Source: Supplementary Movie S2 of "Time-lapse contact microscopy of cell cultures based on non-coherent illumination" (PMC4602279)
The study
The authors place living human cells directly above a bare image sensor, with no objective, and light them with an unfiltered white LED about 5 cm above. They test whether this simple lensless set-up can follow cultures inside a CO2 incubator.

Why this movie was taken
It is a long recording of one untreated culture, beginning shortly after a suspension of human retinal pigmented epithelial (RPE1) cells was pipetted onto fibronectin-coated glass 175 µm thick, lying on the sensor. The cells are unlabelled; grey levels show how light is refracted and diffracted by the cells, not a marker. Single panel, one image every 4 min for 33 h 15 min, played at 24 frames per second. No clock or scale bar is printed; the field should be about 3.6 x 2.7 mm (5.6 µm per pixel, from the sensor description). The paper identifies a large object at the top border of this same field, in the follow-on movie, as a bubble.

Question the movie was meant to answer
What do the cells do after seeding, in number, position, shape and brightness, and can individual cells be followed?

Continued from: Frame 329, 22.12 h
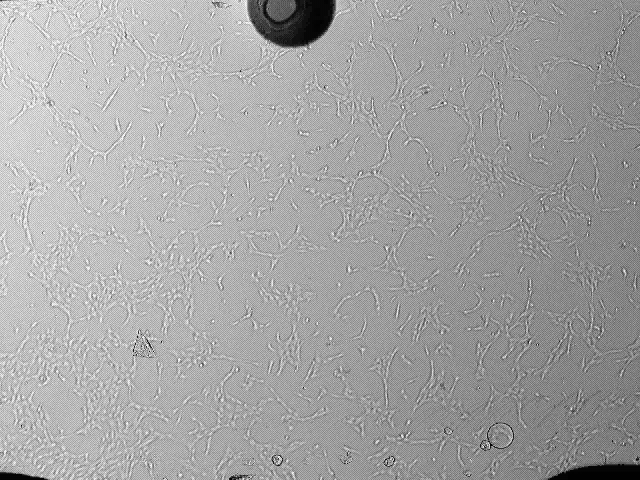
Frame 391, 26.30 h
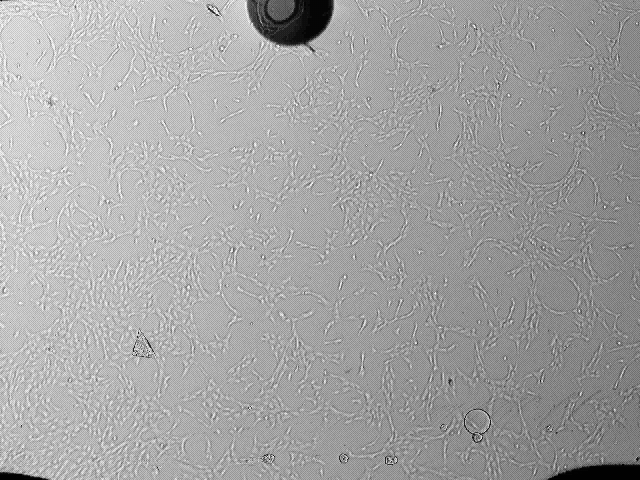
The culture is passing from a strand network toward continuous sheets, fastest in the lower left. There, cells fill in most of the rounded bare patches and extend the crowded area well above the triangular object, packing side by side with neighbours sharing a local axis. In other cultures, spindle-shaped cells align this way when crowding limits their turning. Cells also fill ground at the upper left, centre and right without equivalent areas emptying, and counted bright spots rise by nearly a fifth, so the population has grown. Near the centre, a compact dark-ringed cell at about 24.4 h lengthens into two parallel bars and then two bodies that draw apart by about 25.4 h, probably a division. Elsewhere, isolated spindles round up for about half an hour and re-extend, but two daughters cannot always be resolved. Spreading and immigration still contribute.

Sparser regions keep remodelling. Near the left margin, the descending strand joins the group below by about 22.8 h, arching around bare matrix, but this link has opened by 24.9 h. The V formed beside that strand separates by about 24.2 h. Adhesion turnover and myosin pulling probably still break thin links, while wider groups have enough neighbours to absorb such losses.

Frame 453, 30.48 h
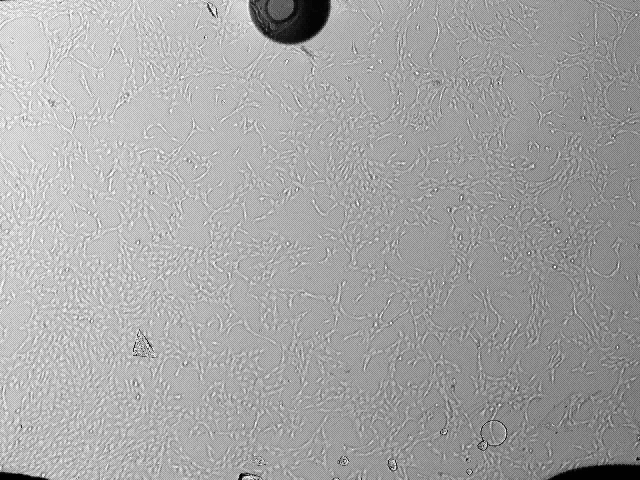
The lower-left cells are closing into a nearly continuous sheet. Most rounded gaps below and left of the triangular object fill progressively, and cells there now look shorter and more evenly packed, as expected when neighbours limit each other's spreading. The central and right-hand groups thicken over the same hours. Dividing cells can be seen inside these groups: one in the right-hand mesh shortens and turns bright, dark-rimmed and round at about 28.7 h, becomes a clear doublet at 29.0 h, and flattens back among its neighbours within minutes; another right of centre does the same, with its doublet at 29.4 h. This order fits mitosis: the cell loosens its adhesions, its cortex rounds it, cytokinesis makes two, and they respread. Settled debris would not arise from a spread cell and end as a respreading pair. Several compact, dark-edged spots now present, including two below the triangular object, may be at this stage, although dying cells can look alike.

Cells at the sheet's upper margin still remodel. A thin strand drops from the upper-left band to a branched cell below by about 27 h, stays taut until 29.8 h, then releases, leaving that cell Y-shaped; a contact or end adhesion probably yielded to myosin tension. Near the left margin, cells break up the ring around a bare patch by about 28.4 h and begin occupying it. Right of centre, another patch is cleared as cells gather at its rim, so filling is not uniform.

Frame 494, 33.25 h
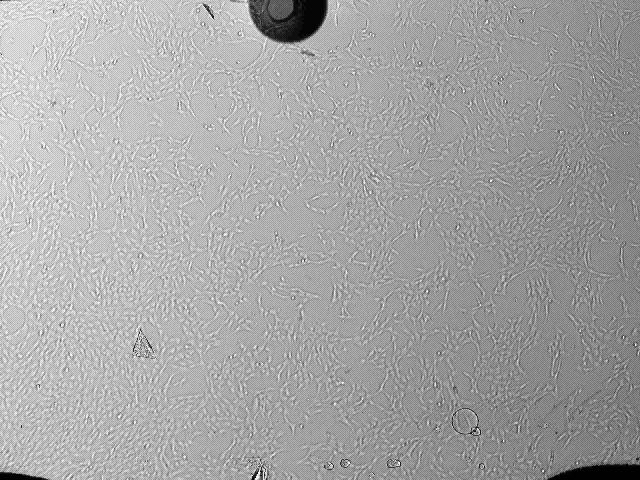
The cells end the recording still filling matrix, but not yet confluent. The lower-left sheet thickens and holds its position while its upper fringe and the ground right of the triangular object become more crowded. Filling is not one-way: just below and right of that object, cells open a rounded patch by about 31.4 h, then spindles extend into it and narrow it. Above the sheet, the cells rimming another patch close in after about 32.3 h, whereas a small hole at the left margin persists. Protrusion into free matrix probably competes with actomyosin tension along each rim. In the lower centre, the branched thin strands break up into broader groups.

Compact, dark-edged spots each appear in place, last about 20-40 min and fade into the sheet while others arise elsewhere. The two below the triangular object start to lengthen within about 16 min and are gone by 30.96 h. Near the right margin, a cell rounds at about 31.4 h, turns into a side-by-side doublet at about 32.0 h and then flattens, very probably a division. That brief life suits mitotic rounding far better than resting debris, so proliferation is contributing to the crowding. Within the packed sheet, daughters are soon lost among their neighbours: network changes can be followed for hours, but individual cells only briefly.

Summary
RPE1 cells land on fibronectin, probably grip it through integrins, and then balance actin-driven protrusion against myosin tension. At 0 h most are compact, bright spots that had been dark when freshly landed, so brightness probably marks the first flattening. By about 0.8 h many have become dimmer ovals and spindles, unevenly from cell to cell. By 2.3 h neighbours change position relative to one another, showing crawling, and short branched groups form. A clump about 80 µm long near the lower left corner loosens from 2-3 h and spreads to about 0.35 mm by 10 h. Strands lengthen elsewhere, and the culture survives two coverslip slips, about 24 µm at 0.27 h and 90 µm at 5.94 h, that were not migration. From 10 to 18 h strands join, fray and separate over hours but look almost static over 4 min, as expected if contacts and adhesions turn over gradually. From about 22 h many-celled meshes replace thin strands, and the lower-left cells close into a nearly continuous sheet by 30 h. Cells round up, turn double and respread, from about 6.4 h to 32 h. At 33.25 h the culture is much more crowded but not confluent.

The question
The movie answers most of it. Shape and brightness form a sequence: dark on landing, bright and compact early in adhesion, dim when spread, and dark-ringed and bright again when rounded for division. Position is clear for groups: cells gather into strands by 10.18 h, rearrange by 17.87 h and fill much of the matrix by 33.25 h. Number rises: counted bright spots roughly double between 2.3 h and the end. When heat rounds the cells of this same field in the follow-on movie, the same count gives two to three times the number of bright and dark spots seen at 0.20 h. Both figures are approximate, because touching cells merge and one spindle can give two spots. Individual cells can be followed when isolated, for up to a few hours, including several probable divisions at 4 min sampling, the clearest near 6.4, 18.9, 21.9, 29.0 and 29.4 h. In strands and sheets, identity is soon lost.

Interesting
First, sparse cells form multicellular strands before they form a sheet. End-to-end cadherin contacts under actomyosin tension could explain this, as could cells following remodelled fibronectin tracks. The pattern is certain, the mechanism is not. Labelled fibronectin, cadherin depletion and blebbistatin would help separate these, as would cutting a strand by laser and measuring recoil.

Second, rounded bare patches open, close or persist while crowding rises nearby. Their rims may carry contractile tension that opposes protrusion into free matrix. I am moderately confident in the behaviour but not in the cause. Imaging actin and phosphorylated myosin at rims, with ROCK or Rac inhibition, would test it; fibronectin staining would check for poor coating.

Third, the lower-left cells form a sheet first, and uneven seeding explains at least part of that lead: a settled clump disperses there and its patch merges with a dense group below the triangular object. Whether its cells also divide faster, or others migrate in, is open. Nuclear tracking with EdU labelling, with clumps removed by filtering the suspension, would distinguish them.

